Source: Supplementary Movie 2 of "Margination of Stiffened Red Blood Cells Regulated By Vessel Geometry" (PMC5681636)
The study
The authors ask how red blood cell stiffness and the shape of a vessel's cross section affect where cells travel across the vessel. They film cells in living mice and in microfluidic channels, and calculate the forces on them.

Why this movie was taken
It is the normal-cell member of a pair filmed in mouse ear venules; the other shows cells stiffened with diamide. Red blood cells from healthy CD1 mice were washed, stained with fluorescein isothiocyanate (FITC, a green fluorescent dye) and, here, not stiffened. They were injected into the heart of a mouse, whose ear was laid against a glass slide on an inverted microscope and filmed with a high-speed camera. The dye marks only the injected cells; the animal's own blood is unstained. Venules studied were 50–100 µm in diameter. Single view; no scale bar, clock or label is visible in the frames supplied, and the frame rate is not given. The identification as normal cells rests on the movie number.

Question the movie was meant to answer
Where across the width of the venule do labelled normal red blood cells travel?

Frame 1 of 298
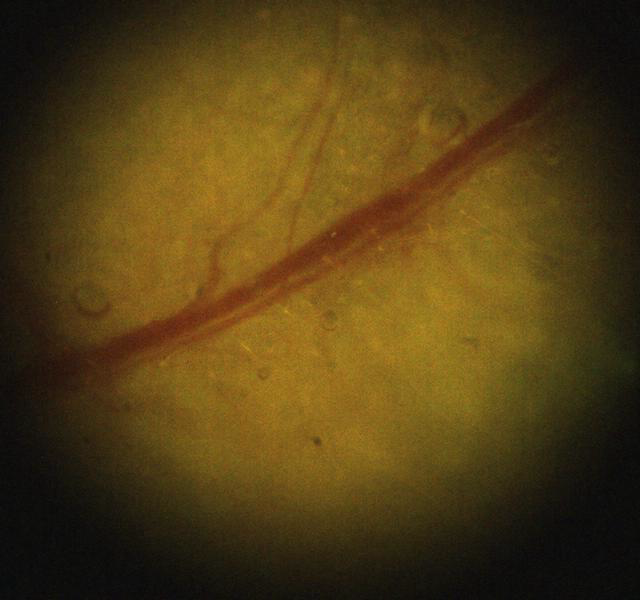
An ear venule is draining blood from the skin's capillaries, and its packed, unlabelled red cells make it visible because their haemoglobin absorbs the light passing through the ear. The widest, darkest vessel crossing the field is probably that venule. Two thin vessels meet it on one side. Either could be a collecting tributary, or an arteriolar branch that only crosses the venule, and a still frame cannot show which. A fainter, narrower vessel runs along the other flank, perhaps the paired arteriole; in mouse ear skin the two often run side by side (PMC4059650).

In vessels this size, a normal red cell is soft: its membrane and spectrin skeleton let it deform in shear. Other work shows that deformable cells are pushed off the wall by hydrodynamic lift, leaving a cell-poor layer there that shrinks when cells stiffen (PMC7093031), while collisions between crowded cells scatter them sideways. The FITC-labelled cells are tracers of that balance, here without diamide stiffening.

The venule is filled along its visible length, with no gap or obvious clot. One bright spot lies inside the dark column, and a second lies farther along, right at the column's border on the side of the thin vessels. Either could be a labelled cell, but similar flecks sit in the tissue, so only movement along the vessel would identify them.

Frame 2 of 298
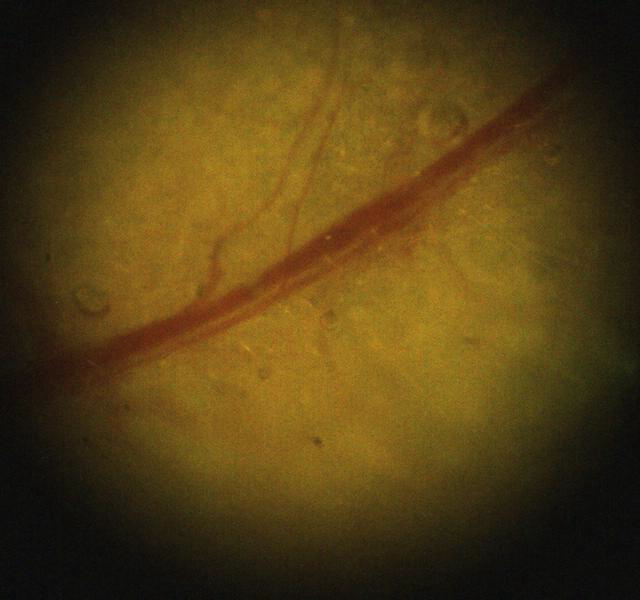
Blood in the venule is probably flowing toward the end where the two thin vessels join. The bright spot inside the dark column has moved along the vessel by about a quarter of its width, while flecks in the surrounding tissue stayed in place. The second spot, upstream at the column's border, has moved the same way by about a third of the width there. Two spots moving together along the vessel make both more likely to be FITC-labelled red cells than tissue flecks, although a single step does not settle it. The thin vessels' slant does not help: it would suit tributaries joining with this flow or a branch carrying blood away from it.

The two cells keep different lanes, one part-way from the midline toward the side of the thin vessels and the other along that side's edge. A soft cell held off the wall by lift could travel in the first. The second suggests that labelled cells can also run beside the wall. Lift and collisions would be expected to shift a cell sideways much more slowly than flow carries it forward. The venule's course and filling are otherwise unchanged.

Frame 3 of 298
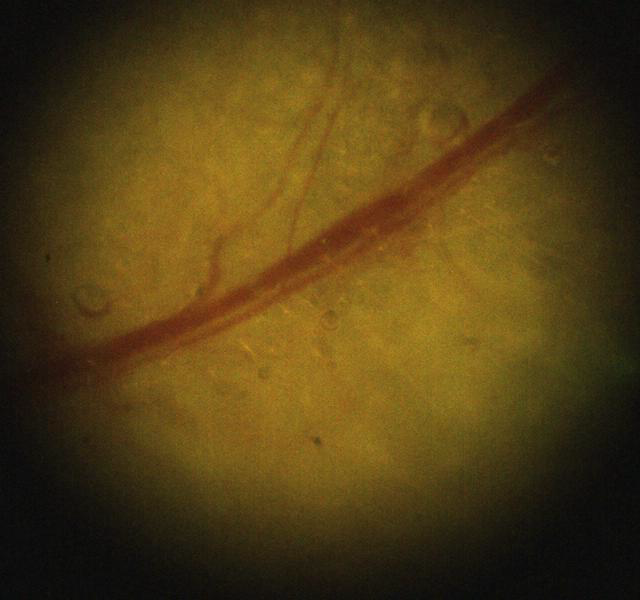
Flow is carrying both bright spots steadily along the venule, so they are now probably FITC-labelled red cells. The interior one advanced again in the same direction, toward the end where the thin vessels join, by about a quarter of the column's width, while the tissue flecks stayed put. The border one also took a second step, slightly longer than a third of the width. These repeated steps strengthen the inferred flow direction. The interior spot spans roughly a tenth of that width, plausible for a mouse red cell of about 6 µm in a venule of 50 µm or more.

The interior cell stays between the midline and the side of the thin vessels, and the border cell stays at that side's edge; neither drifts clearly across the stream. Lift could keep the first off the side walls, but it has not moved the second inward on this timescale. This view collapses depth, and haemoglobin in the surrounding cells absorbs light, so labelled cells deep in the stream may be hidden and the interior cell could be travelling near the wall facing the objective. The venule remains filled and otherwise unchanged.

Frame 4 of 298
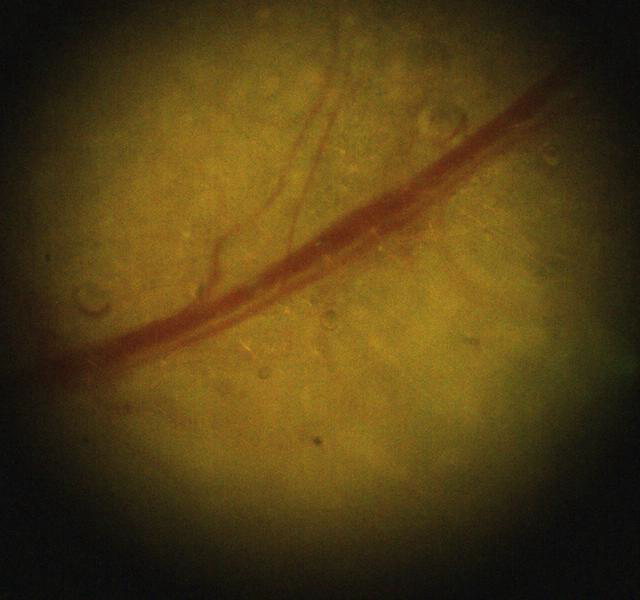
Flow keeps carrying the probable FITC-labelled cell in the interior lane toward the end where the thin vessels join. Its third step is a little over a quarter of the column's width, close to the earlier ones, while nearby tissue flecks hold their positions. Near-equal steps suggest steady drainage with no visible surge or reversal, as expected in a venule, although a few frames are too short to rule out slower pulsation.

The cell stays between the midline and that side's edge, with no sideways shift larger than the measurement error, so lift and collisions have not visibly moved it across the stream. Its speed may later help with the hidden depth: blood moves slowest at the wall, so faster labelled cells elsewhere would suggest that this one is near a wall above or below. The cell looks fainter, but many tissue flecks also lose contrast, so this is not evidence that it sank deeper or turned. The border cell is too faint to place in this frame. The vessels themselves are unchanged.

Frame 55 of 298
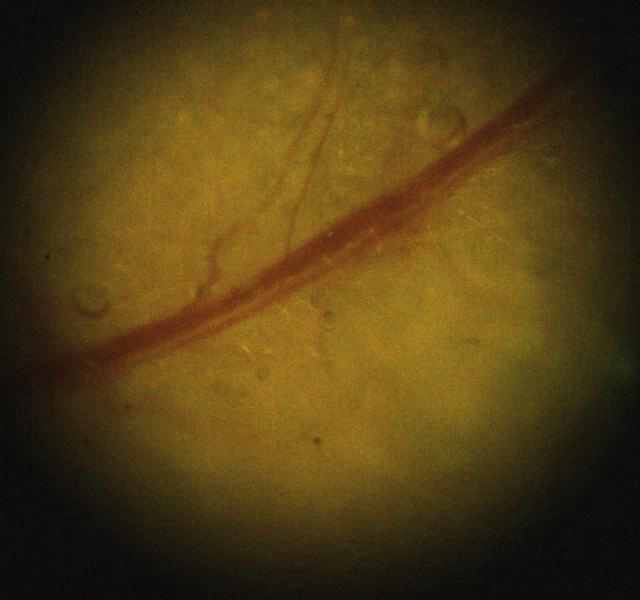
The venule is still draining, and moving FITC-labelled cells now show that its two thin side vessels do opposite jobs. In the one reached first by the flow, cells ran away from the venule at more than a column width per frame, so it is probably an arteriolar branch that crosses the venule to supply the skin. In the one reached second, a cell travelled its whole length toward the venule at roughly two fifths of a width per frame, so that is a true tributary.

Several labelled cells have passed through the venule. The border cell stayed on the tributary side's edge for some thirty frames, advancing about a third of a width per frame, without being carried inward. Now three cells are in view: one between the midline and the tributary side, and two along the far border. Lift has therefore not confined normal cells to the interior in this view.

The interior-looking cell is the slowest, at about a fifth of a width per frame against about a third for the two at the border. It is probably close to the wall above or below, where depth is hidden. The venule's calibre and filling are unchanged.

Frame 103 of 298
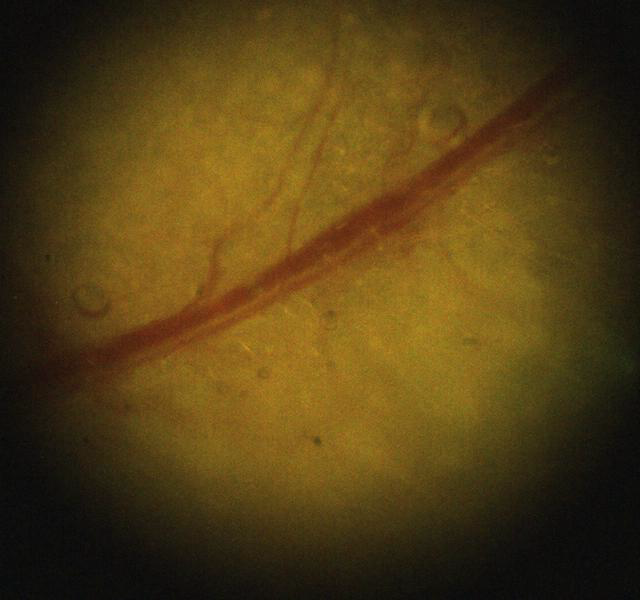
The venule is carrying FITC-labelled cells in layers of clearly different speed toward its tributary end. One elongated cell travels near the column's midline and a second follows in a lane roughly a quarter of the width nearer the tributary side; both advance about half a width per frame, the follower perhaps slightly faster. A third keeps to the tributary side's edge and advances just over a quarter. Blood is slowest at the wall, so the edge cell is probably in the wall's drag and the other two in the faster core.

Earlier in this interval the two far-border cells carried on downstream along that edge. None of these cells drifted clearly across the stream, so lift and collisions are not visibly sorting them over this length of vessel. The elongation of the fast cells lies along the flow; it could be a stretched or edge-on red cell, two neighbouring cells, or blur during exposure, so it does not demonstrate deformation. The arteriolar branch passed two more cells away from the venule at the end of the interval. The venule's calibre and filling are unchanged.

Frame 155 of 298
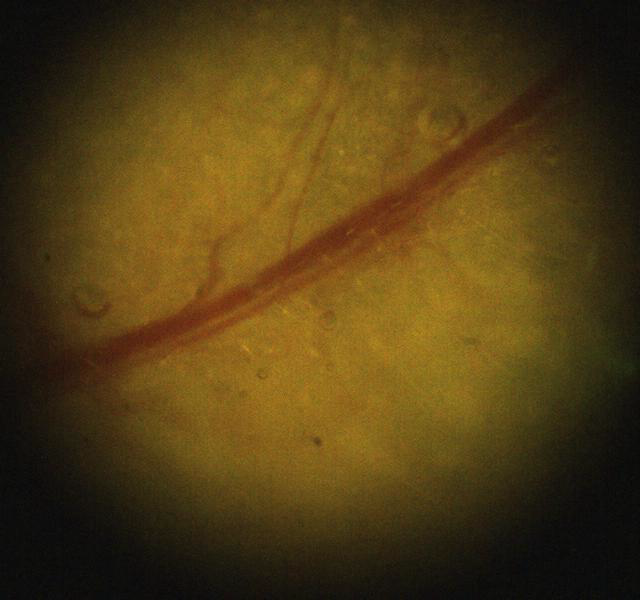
The venule is draining one way while the narrower vessel beside it carries blood the other way. Faint FITC-labelled cells streak along this companion against the venule's flow at about one to two column widths per frame, roughly three times the venule's speed. Fast flow in a narrower, paired vessel running the opposite way identifies it as the arteriole, and it is probably what supplies the branch crossing the venule.

Three labelled cells now travel in file in the venule, all between the midline and the far border. The leader advances about half a width per frame; the two behind are faster, the last at about two thirds, and their distances to the leader shrank over the last ten frames. They are therefore in different layers, and the followers are probably nearer the fast core. Two are elongated by about as much as they advance, so motion blur could account for the stretching.

No clear sideways drift shows as they close up, so any collisions with host cells have not visibly displaced them. The venule's calibre and filling are unchanged, indicating sustained perfusion.

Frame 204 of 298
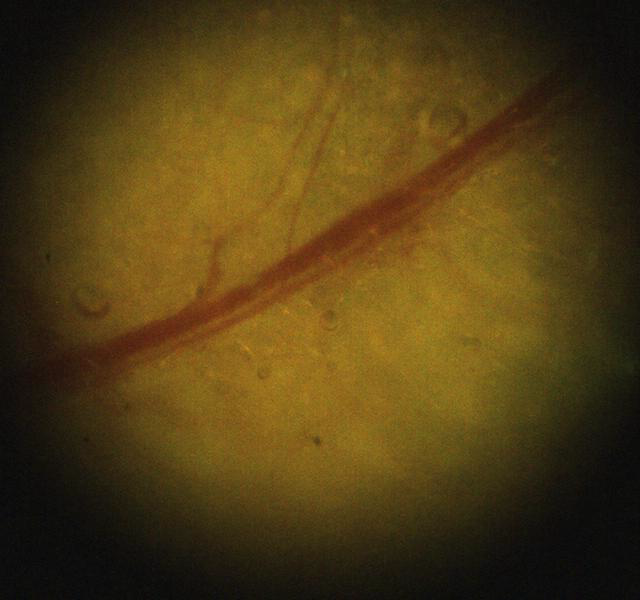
The venule is still draining, and after a pause a new FITC-labelled cell is entering its dim upstream end. The cells that were travelling in file moved on past the tributary's mouth, still on the far half of the column, and none could be followed for some fifteen frames. The newcomer advances about two fifths of a column width per frame toward the tributary end, in a lane between the midline and the tributary side, so flow has the same direction as before.

The pause in the venule was not a pause in perfusion: labelled cells kept streaking along the arteriole in the opposite direction and out along its branch, away from the venule. The gap therefore fits injected cells being a sparse minority that arrive irregularly, although some could have passed unseen, deep among absorbing host cells. The bright fleck on the venule's far flank holds its place, so it is not a tracer. The venule, tributary and arteriole remain filled at similar calibre, showing no lasting constriction.

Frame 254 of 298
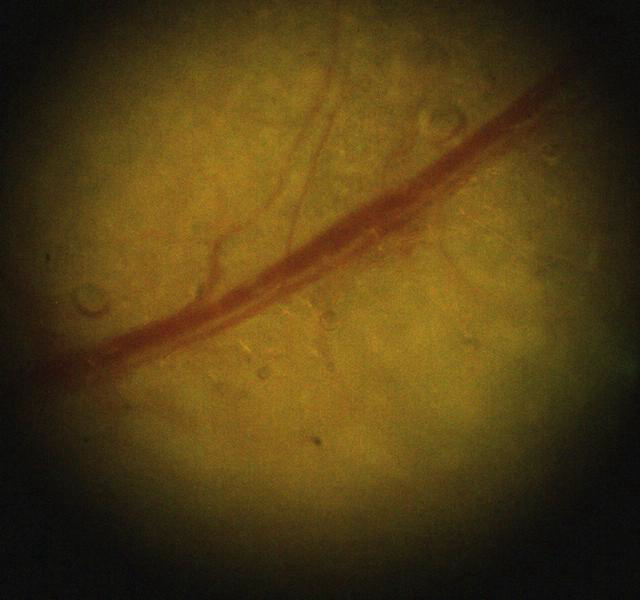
The venule is carrying FITC-labelled cells mainly along its tributary-side half. Two crossed the well-lit stretch during this interval. The first kept part-way between the midline and the tributary side and drifted closer to the midline as it neared the tributary's mouth. The second stayed close to the tributary-side edge and has now nearly reached that mouth. Both advanced about two fifths of a column width per frame. A third now runs along the same edge farther upstream at about a third, slower as expected beside the wall, and a fourth is just entering.

The first cell's inward shift could be lift, but the column's own border also moves inward where the vessel narrows near the junction and tributary blood enters on that side, so it may simply have followed the streamlines. In the arteriole, labelled cells keep passing the opposite way at about one and a half widths per frame.

The pale strip between venule and arteriole keeps its place. It is probably tissue separating two vessels, so it should not be read as the cell-poor plasma layer, which would lie inside the venule's own wall. Both vessels keep their calibre.

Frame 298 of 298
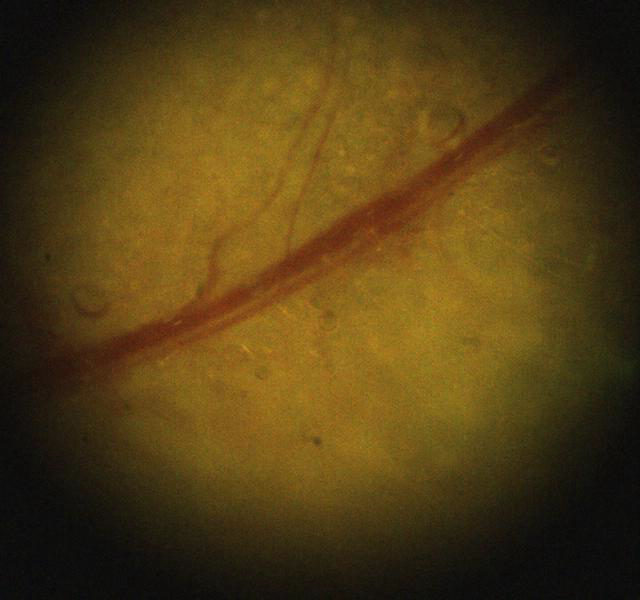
The venule ends the movie with at least six probable FITC-labelled cells in view at once, spread across its width and all moving toward the tributary end. Two run along the tributary-side edge, advancing about a quarter to a third of a column width per frame. Three near the midline advance about half to two thirds. This slow edge and faster core, seen in the same few frames, is the speed gradient that generates lift and collisions. One of the midline cells has just passed the tributary's mouth, without a clear sideways shift; a labelled cell also came down the tributary to that mouth.

A sixth cell entered at the far border and has moved somewhat inward, at about two thirds of a width per frame. That is too fast for a cell beside a wall, so the venule probably extends beyond its dark border on the arteriole's side, where the two vessels overlap or blur together.

Overall, soft cells reach the tributary-side edge as well as the interior, so lift has not kept them all toward the axis. Hidden depth and small numbers limit the rest, and a role for stiffness needs the diamide-treated counterpart. Calibre and filling remain unchanged.

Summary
An ear venule drains skin blood while its paired arteriole, alongside, carries blood the opposite way. Haemoglobin in the host's unlabelled red cells outlines both, and sparse FITC-labelled normal cells report their movement. About 25 labelled cells could be followed in the venule, all in one direction, advancing about a fifth to two thirds of the column's width per frame. They passed throughout the movie, apart from a pause of some fifteen frames before about frame 198, and at least six were in view at the end (298). Labelled cells in the narrower companion ran against them at roughly three times their speed, which identifies it as the arteriole. Of the two thin side vessels, the one the venule's flow reaches first carried cells away from the venule, so it is probably an arteriolar branch crossing it; the second delivered cells to the venule and is a true tributary. The tissue stayed still, so this motion is flow. Calibre and filling did not visibly change. In other work, wall lift moves soft cells inward while collisions scatter them; most cells here kept their lane. Without a frame rate, real speeds are unknown.

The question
Partly answered. Labelled normal cells travelled across the whole visible width of the venule. Of about 25, roughly a third ran in the central third, a third between there and the borders, and a third along the two side borders. Those along the tributary-side border were slow, as expected beside a wall, and stayed there for tens of frames. Cells near the midline were mostly faster. Normal cells in this vessel were therefore not confined to the axis, although this does not exclude a modest preference. The view collapses depth, host blood may hide deep cells and favour those near the objective or the edges, and slow cells are easier to follow. In the paired movie, from another ear venule, labelled cells ran mainly in two bands either side of a sparsely used midline; that differs from the spread here, but two vessels cannot show that stiffness is the cause.

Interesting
First, depth can be partly read from speed. Around frame 55 a cell that looked interior was slower than two at the far border, so it was probably near the wall above or below; later, a far-border cell was among the fastest, so the lumen probably extends beyond the dark column there. Confidence is moderate. Depth-resolved imaging of the lumen and its flow would test both.

Second, most cells kept their lane along the visible length. A few shifted relative to the midline, mainly where the column narrows and the tributary joins, so streamlines may explain this as well as lift. Confidence is low. Tracking hundreds of cells at several distances from a junction would separate them.

Third, arteriole and venule flow in opposite directions a fraction of a width apart, with an arteriolar branch crossing between. Countercurrent heat exchange is possible. The opposed flow is clear; the exchange is a guess. Temperature measurements along the pair could test it.

